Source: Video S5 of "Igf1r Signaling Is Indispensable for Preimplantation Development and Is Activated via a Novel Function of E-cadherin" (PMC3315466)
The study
The authors replace E-cadherin in mouse embryos with N-cadherin or with E-/N-cadherin chimeras, or remove it, film the embryos in culture with or without added compounds, and test what each part of E-cadherin does in blastocyst formation.

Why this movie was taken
It is one of a set in which embryos of different cadherin genotypes are cultured with iloprost, a stable prostacyclin analogue used to block programmed cell death. An E-cadherin-null embryo and a control littermate, isolated at E2.5, are cultured in KSOM drops with 1 µM iloprost. Transmitted-light images, greyscale, no fluorescent marker. Two embryos are fully in view side by side, with parts of others at the edges; no labels are visible in the frames supplied, and the caption does not say which embryo is the mutant. One picture every 15 min for 24 h; no clock or scale bar is visible. The file has about 82 distinct images, fewer than expected for 24 h, so exact frame times are unsure.

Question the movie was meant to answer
How does each embryo develop over the 24 h in iloprost, and do the two genotypes differ?

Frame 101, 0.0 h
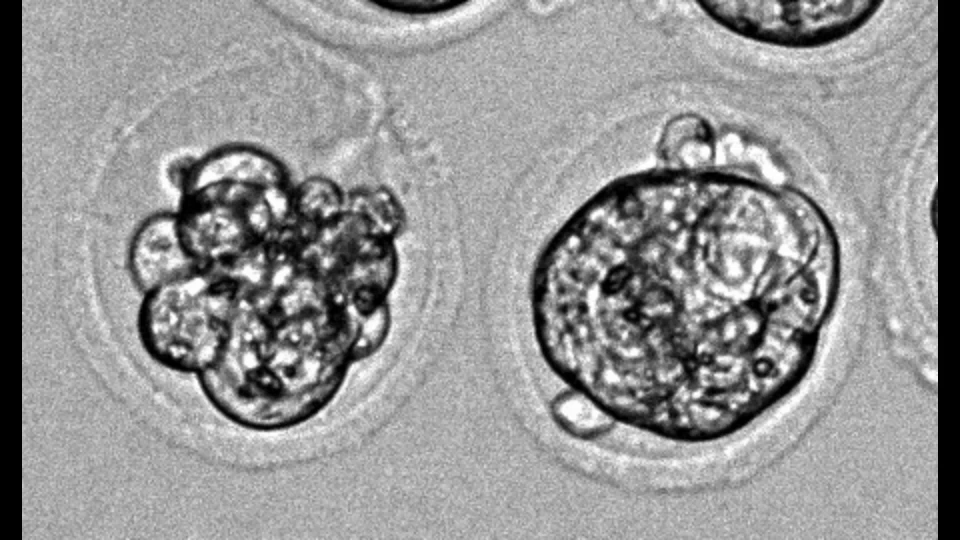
Two preimplantation embryos sit inside their zonae pellucidae at the stage when a ball of blastomeres normally becomes an epithelium around a cavity. In normal mouse embryos, E-cadherin, linked through catenins to actin, joins the blastomeres during compaction. The outer cells polarise, seal with tight junctions and become trophectoderm, which pumps ions inward so that water follows and the blastocoel fills. Zygotic E-cadherin nulls are known to compact at first on maternal protein, then lose cohesion as it runs out. Iloprost is meant to keep cells alive, so the test is whether survival alone lets an embryo without E-cadherin build a trophectoderm.

The two embryos already differ. In one, the blastomeres bulge as separate spheres of unequal size with deep clefts between them, so cortical tension is rounding each cell with little adhesion to flatten it against its neighbours. The other holds its cells under one smooth, continuous outline, as compacted outer cells do; a clear rounded area near one edge may be a nascent blastocoel, though a large pale cell could look similar. A few small bodies lie outside its outline, probably polar bodies or excluded cells or fragments. The loose embryo is probably the null, but that is inferred from its form.

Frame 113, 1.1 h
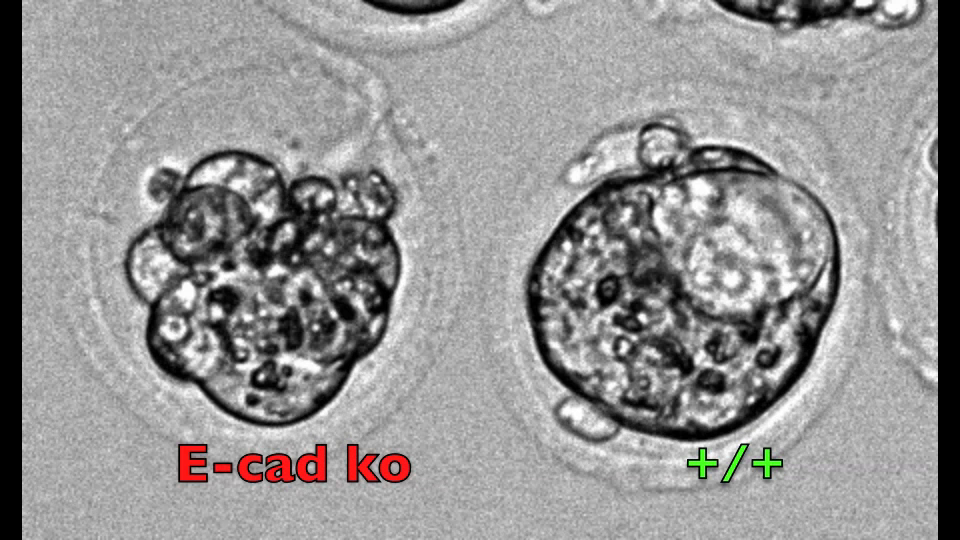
The wild-type embryo is expanding its blastocoel. The frames now carry genotype labels, which confirm that the loose embryo is the E-cadherin null. In the control, the clear area beside the outer wall has widened into a rounded cavity with a sharp inner border, and only a thin wall covers it, so it is a blastocoel rather than a pale cell. Growth like this needs a sealed trophectoderm: Na+/K+-ATPase is known to drive ions inward, and tight junctions hold the water that follows. The embryo's profile has grown too, by about 6% in area, so the fluid is already inflating the whole embryo as well as pushing cells aside and stretching the wall; a slight rotation could exaggerate the cavity's gain.

The null shows no comparable cavity. Its blastomeres shift and some lower clefts become shallower, but the upper cells remain rounded and a small body stands apart at the edge. Cells can still touch and move, but they have not closed into one smooth epithelium.

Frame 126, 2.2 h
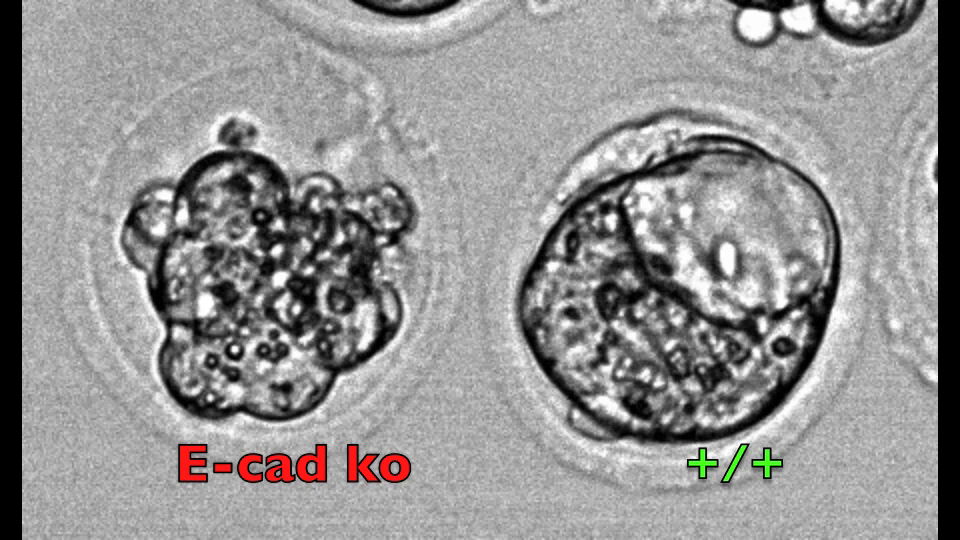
The wild-type trophectoderm keeps pumping fluid faster than it leaks, and the blastocoel now takes up about a third of the embryo's profile. The cavity's inner border has advanced steadily, pressing the remaining cells into a thick crescent that probably includes the future inner cell mass. The outer wall stays thin and unbroken, so its junctions are holding. The embryo is swelling as a whole, by about 8% in profile area since 1.1 h, and the small bodies outside it have been flattened against the zona.

The null's blastomeres keep changing shape and partners without sealing together. A lower cell rounds up as a distinct sphere, then spreads back against its neighbour, while the upper cells rearrange into one prominent dome. The shallower clefts noted earlier were therefore not lasting progress towards compaction. Cortical contractility and weak remaining adhesion probably drive this shuffling, though embryo rotation may contribute. One cell at the edge loses its smooth outline from 1.3 h and turns ragged, perhaps beginning to deteriorate. Small vacuoles or droplets dot the cells, but no shared cavity appears. The other blastomeres remain intact and mobile, so their failure to form an epithelium is not simply wholesale death.

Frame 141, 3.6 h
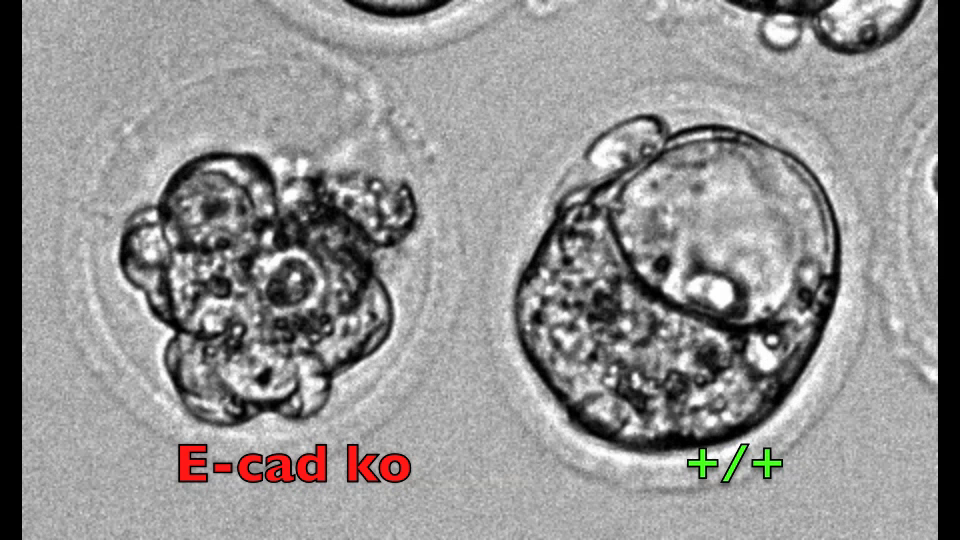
The wild-type trophectoderm keeps filling the embryo, although the cavity's visible growth has slowed: the blastocoel has become rounder and about 14% larger in profile, and the embryo's outline has grown by about 8%. Sustained pressure against an intact wall would smooth the inner border in this way. A bright, droplet-like body enlarges along that border, possibly a fluid pocket or vacuole beside the main cavity. One excluded body rounds into an oval while the embryo is still growing, so the shape of these bodies is a poor gauge of swelling.

The null's cells continue to round and slide over one another. The upper dome now shows a second contour, probably one cell overlapping another, and the lower pair becomes three lobes; a division is possible, but overlap or blebbing could look the same. A round, granular body with a clear rim appears at the centre by 2.7 h and persists, perhaps a cell fragment in a vacuole or a small gap. It is not an expanding, epithelium-lined blastocoel. The null's cells remain active, yet deep clefts persist, consistent with adhesion too weak to seal an outer layer.

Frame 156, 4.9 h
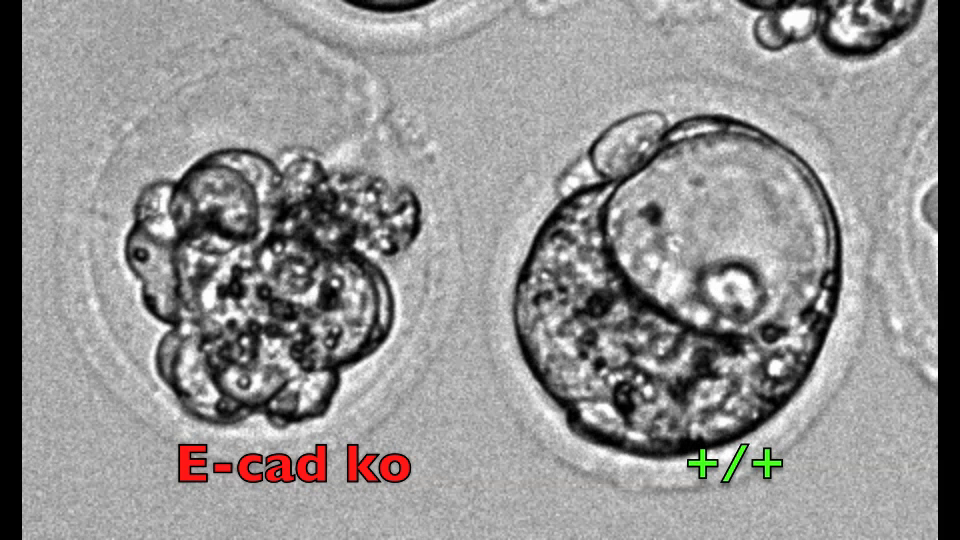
The wild-type trophectoderm goes on filling the blastocoel at the same modest pace: the cavity gains about another 16% in profile and the embryo about 5%, under a thin, unbroken wall. The droplet-like body has moved clear of the cavity's inner border and sits inside the cavity's outline with its own dark rim. It is therefore probably not a pocket merging from beside the cavity, as suggested earlier, but a vacuole or bleb on a cell facing the lumen, or in the trophectoderm above or below it.

The null's cells keep remodelling their contacts. The rimmed central body is lost from view by 4.5 h, so it was not a growing lumen. On the side beside it, a thin, crescent-shaped cell now seems to wrap a rounded neighbour, and the upper dome shows a similar overlap. Residual adhesion probably permits such local spreading, but clefts still separate the lobes. At the edge, the ragged cell has become dark and granular, and the one outside it is notched into small lobes by 4.5 h. These cells are probably deteriorating even in iloprost, although no death marker shows it.

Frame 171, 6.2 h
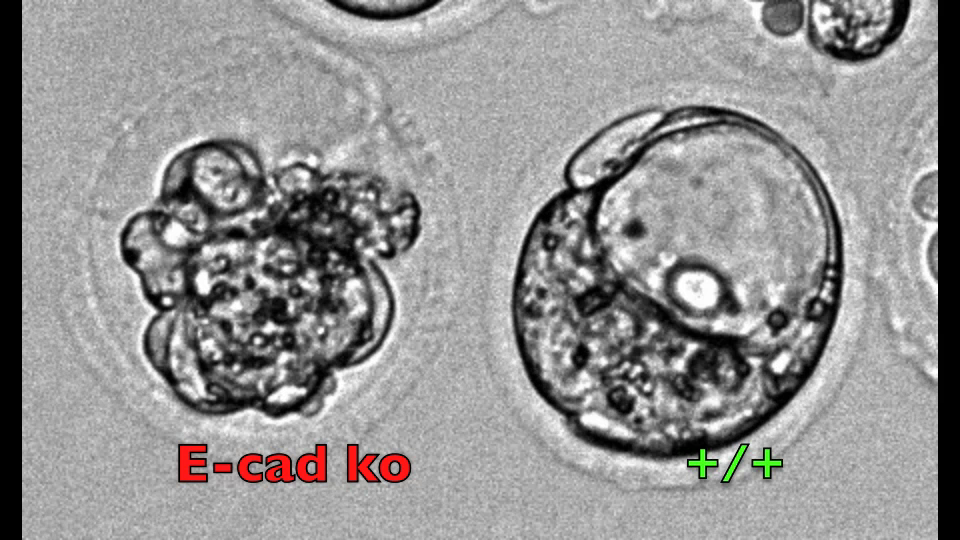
The null's cells are drawing partly together without sealing. The lower lobes lose their separate outlines and join the centre in a broader granular mass. Thin, clear crescents persist along two sides of it, probably cells spread over their neighbours, though fluid-filled blebs could look similar. Residual adhesion or cortical contraction could pull cells together like this, but overlap in depth can also hide boundaries. The upper cell rounds into a distinct sphere by 5.8 h, then appears as an oval within a crescent again, so its contacts are still unstable. Deep clefts separate it and the side cells from the mass, and no shared lumen appears. The dark granular cells stay in place without further visible breakup.

The wild-type trophectoderm continues its steady net filling: the blastocoel and embryo outline both enlarge by several per cent beneath an intact wall. The rimmed body shifts within the cavity's outline rather than merging with it, still consistent with a vacuole or bleb.

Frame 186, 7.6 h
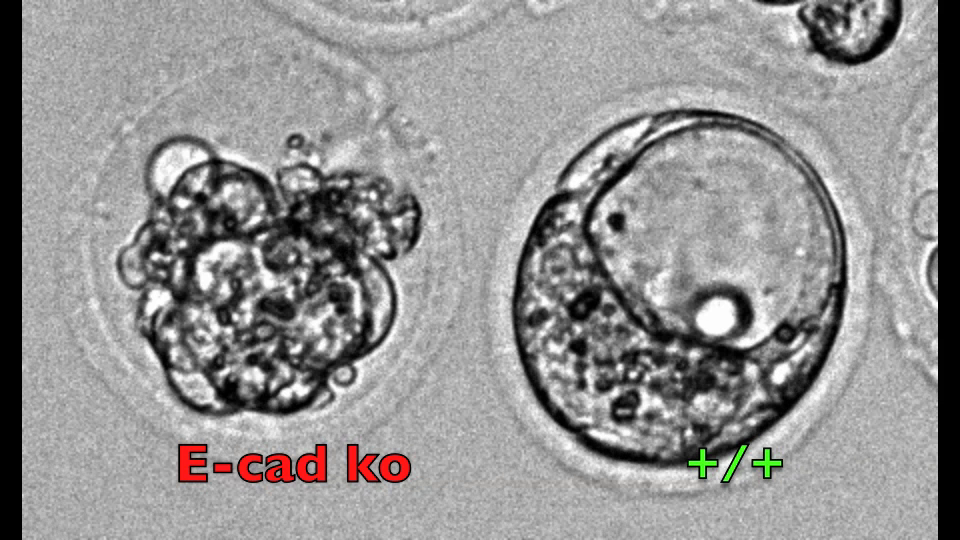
The null's cells are now blebbing. On the upper cell, where an oval lay within a crescent until 6.7 h, a clear, smooth-walled bubble bulges out by 7.1 h and rounds up further by 7.6 h. With almost no granules inside, it is probably a large bleb, where pressure has lifted membrane off the actin cortex, or fluid trapped in or under one cell. This strengthens the fluid-filled reading of that upper crescent. The side cell loses its smooth lobe, becomes knobbly and pushes out a smaller clear bulge, and a small sphere stands out at the lower margin. Blebbing can accompany injury or apoptosis, but also strong contractility in poorly attached cells; no wholesale breakup follows. Any fluid stays in separate pockets, without a shared lumen.

The wild-type blastocoel widens only slightly. The excluded cell flattens against the wall, and the rimmed body now lies by the inner cells, probably attached there or settled onto them.

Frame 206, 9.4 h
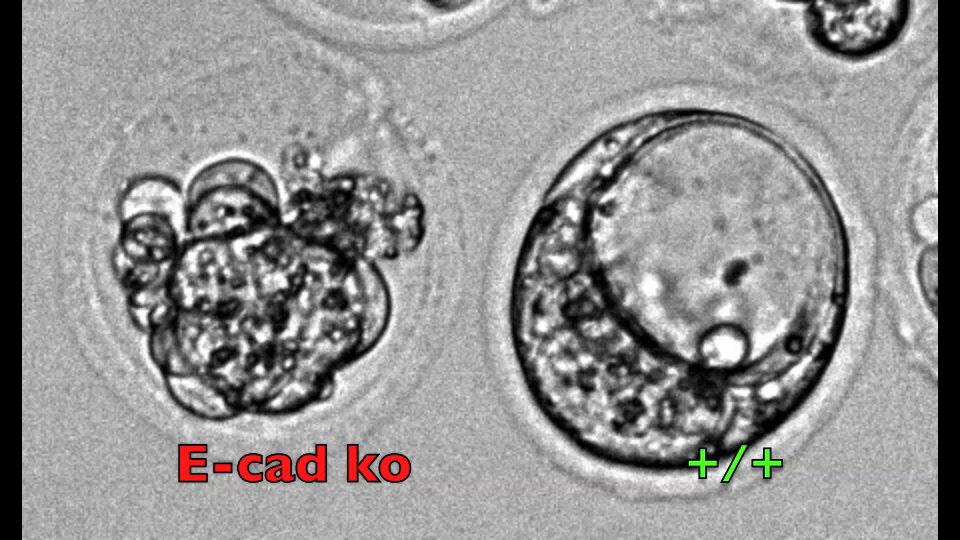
The null's central cells pull into a tighter mass, yet the embryo still does not seal. Their lobes merge under a smoother, more continuous outline by 9.4 h, while the upper cell and the side cells stay outside it behind clefts. Contractility and residual adhesion could do this, although overlap still hides boundaries. The side cells now form a column of small spheres. The clear bubble persists, separated from the upper cell by a cleft and sitting with these side cells, so it may never have belonged to the upper cell. Ordinary blebs retract within minutes, so about two hours of persistence favours trapped fluid or a failed, non-retracting bleb. The upper cell again carries a smooth, clear cap. No shared lumen opens.

The wild-type blastocoel deepens slightly towards the inner cells under an unbroken wall. A dark point on the rimmed body at 8.2 h lies apart from it by 8.5 h and drifts farther into the cavity's outline, probably a shed fragment.

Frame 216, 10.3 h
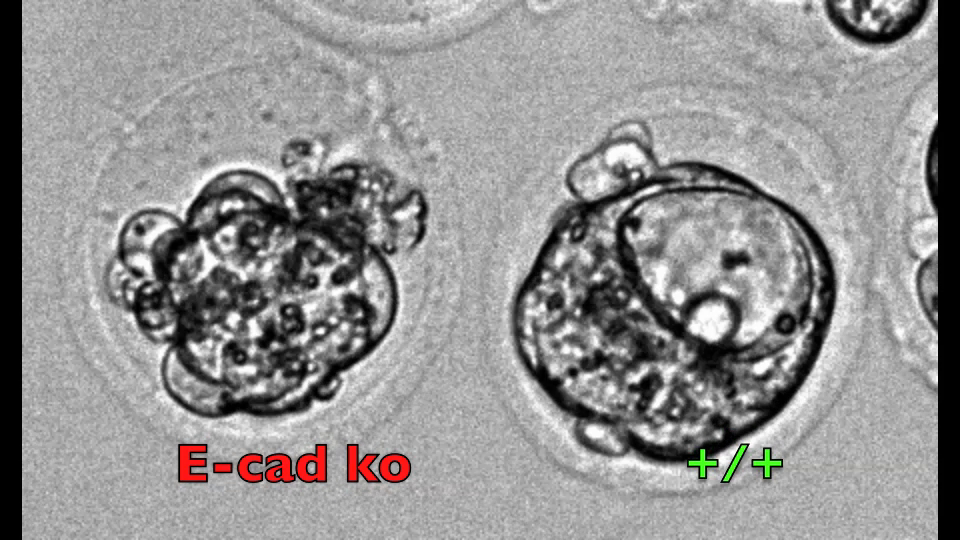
The wild-type blastocyst has partly collapsed. Its cavity was still full at 9.8 h but by 10.3 h has lost roughly half its visible area, and the embryo's outline has shrunk with it. Ion pumping could not reverse that fast, so fluid probably escaped through a brief opening between trophectoderm cells, forced by pressure or by a dividing or contracting cell; no breach is visible. Mouse blastocysts in culture are known to collapse and refill. The wall recoils into a thicker layer, as a stretched epithelium does when unloaded, and a gap opens beneath the zona. Two excluded bodies now bulge outward there, so here their flattening did reflect swelling. The rimmed body and dark fragment stay within the cavity's outline, and no cells separate, so cohesion survives.

The null's upper cell settles against or over the central mass, and its cleft becomes shallower. The side spheres regroup, and the clear bubble persists, now with a dark granule. No shared lumen forms.

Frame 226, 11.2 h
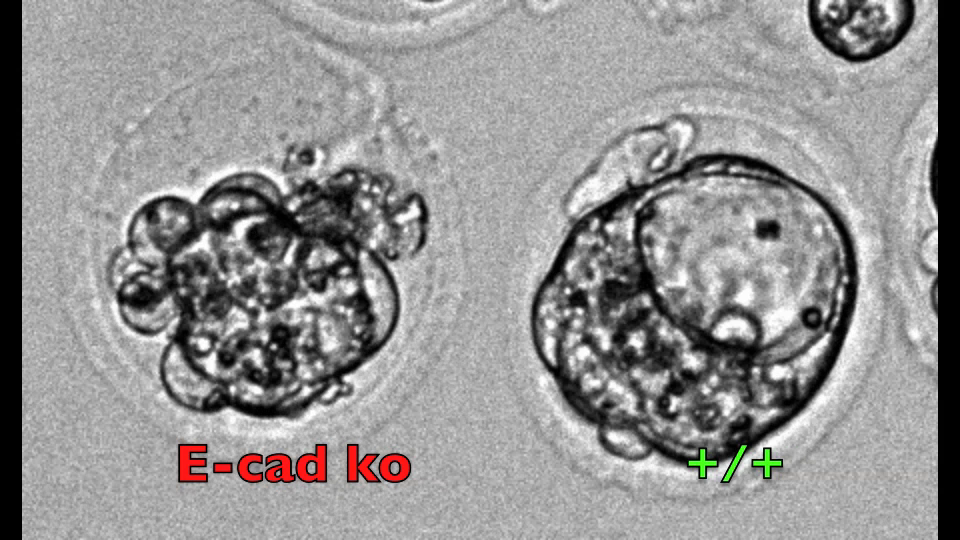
The wild-type trophectoderm has resealed and is refilling its blastocoel. The embryo regains about 3–4% of its profile in each picture after the collapse, and by 11.2 h the cavity has widened by roughly a fifth and rounded, pushing the inner cells into a narrower crescent. Recovery is much slower than the collapse, as expected if a brief leak closed and ion pumping is gradually drawing water back in. The rimmed body now shows only as a dome on the inner cells, which supports attachment there. The upper excluded body elongates along the wall although a gap remains beneath the zona, so it may be spreading rather than being squeezed.

The null's central mass stays cohesive but unsealed. Its clear side bubble turns granular, so it was probably part of a cell, not just trapped fluid, unless a neighbour has slid across it. A sphere below it shows a dark core, possibly condensed, dying contents, though without a death marker this is uncertain. The clear crescents persist at the margin, and no shared lumen opens.

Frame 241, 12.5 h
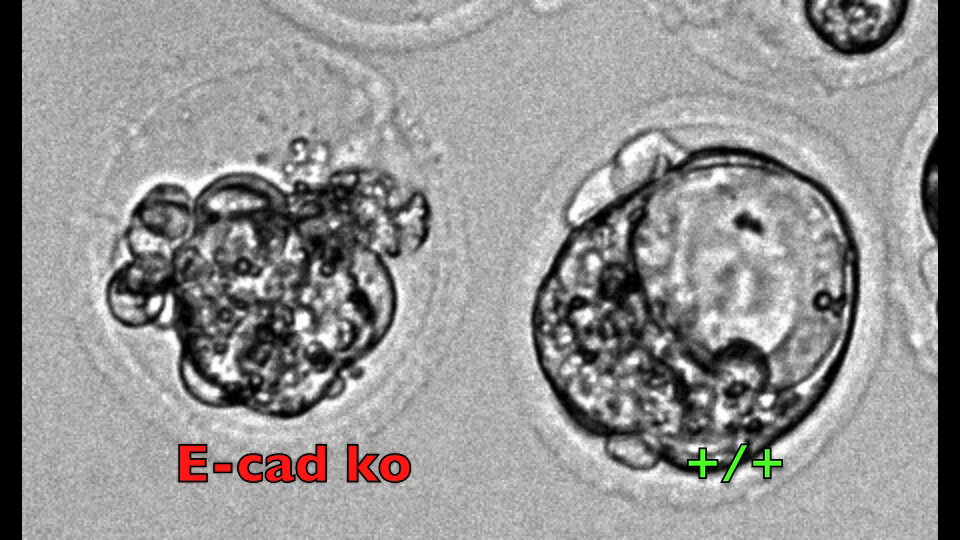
The wild-type trophectoderm keeps refilling, but slowly: the blastocoel broadens slightly under an unbroken wall, without another collapse. The clearer change is among the cells facing the cavity. The dome on the inner cells, pale until 11.6 h, has a thick dark cap by 12.0 h and granular contents below it by 12.5 h. It may be an inner cell rounding or bulging into the lumen, or the earlier vacuole or bleb refocused as cells shift beneath it. The neighbouring inner cells also regroup, with a more distinct furrow between two clusters. The dark fragment becomes two-lobed and stays in place, so it is probably stuck to the wall rather than floating free. The elongated excluded body resolves into two lobes, weakening the idea that one cell was spreading.

The null's side spheres keep rearranging, and the sphere with the dark core persists without visible breakup. The marginal crescents narrow as the central mass shifts against them, yet clefts remain and no shared lumen opens.

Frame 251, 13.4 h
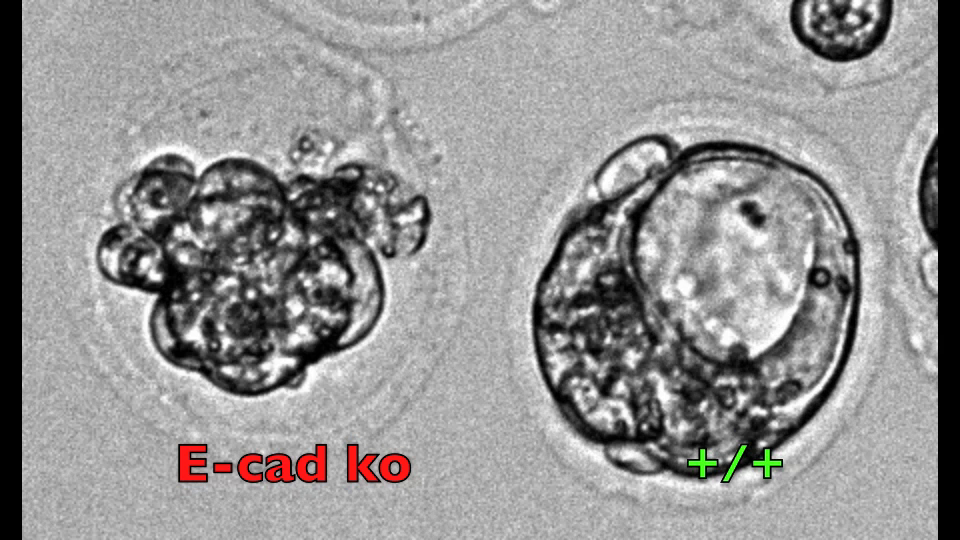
The null's cells are pulling back into separate lobes rather than continuing to merge. The upper cell's clear cap becomes a granular dome by 13.4 h, with sharper notches beside it, and a lower lobe stands out from the central mass. The clear crescent on the side away from the small spheres widens, so its earlier narrowing did not last. Cortical tension acting against weak adhesion probably drives this, though fluid trapped in or under that crescent cell could also widen it. The dark-cored sphere remains attached and intact. Thirteen hours on, cells persist and move without sealing a shared lumen.

The wild-type trophectoderm goes on refilling: the outline stays smooth and the embryo's profile grows by about 5%. The dome on the inner cells flattens to a small dark point, so it was probably a transient bulge, unless it turned out of view. A grey crescent that already lay between the bright cavity area and part of the outer wall thickens into a broad band. Because the embryo is growing, this is more likely trophectoderm bulging into the cavity, or overlapping it in depth, than another collapse.

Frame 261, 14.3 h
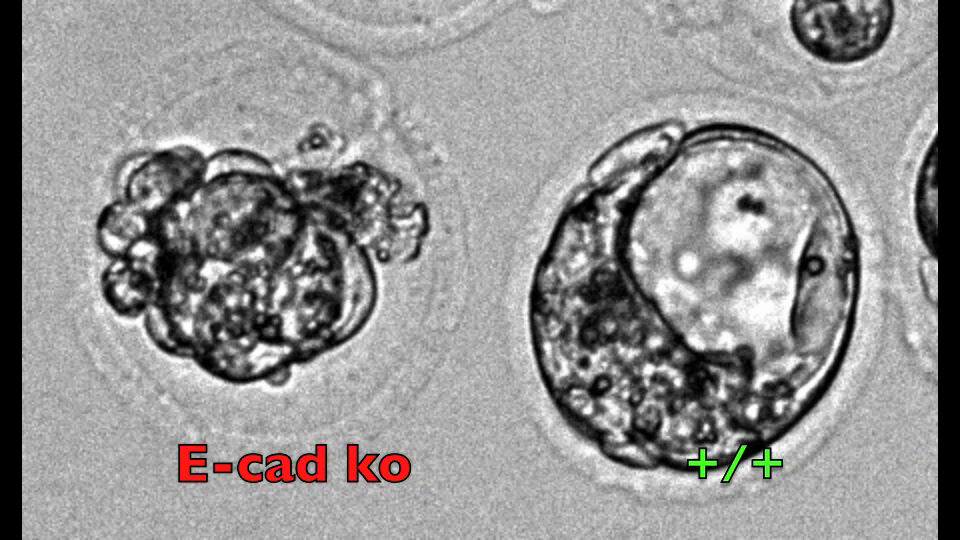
The wild-type trophectoderm is still pumping in fluid faster than it leaks. The embryo's outline enlarges, and by 14.3 h the upper excluded body is squeezed into a thin strip against the zona as its gap closes, the reverse of what happened at the collapse. Meanwhile the grey band beside the outer wall narrows into a sharply edged lens and the cavity opens between it and the inner cells. It is probably a thick trophectoderm cell or fold flattening as the wall stretches, though a slight turn could also change its profile. The dome on the inner cells bulges again at 13.8 h, then sinks to a low hook, so its flattening at 13.4 h was brief and it may be a cell repeatedly rounding or blebbing.

The null's upper cell rounds into a distinct granular sphere, again under a clear cap, while the side cells separate into three spheres. Contacts keep changing, the marginal crescent persists, and no shared lumen opens.

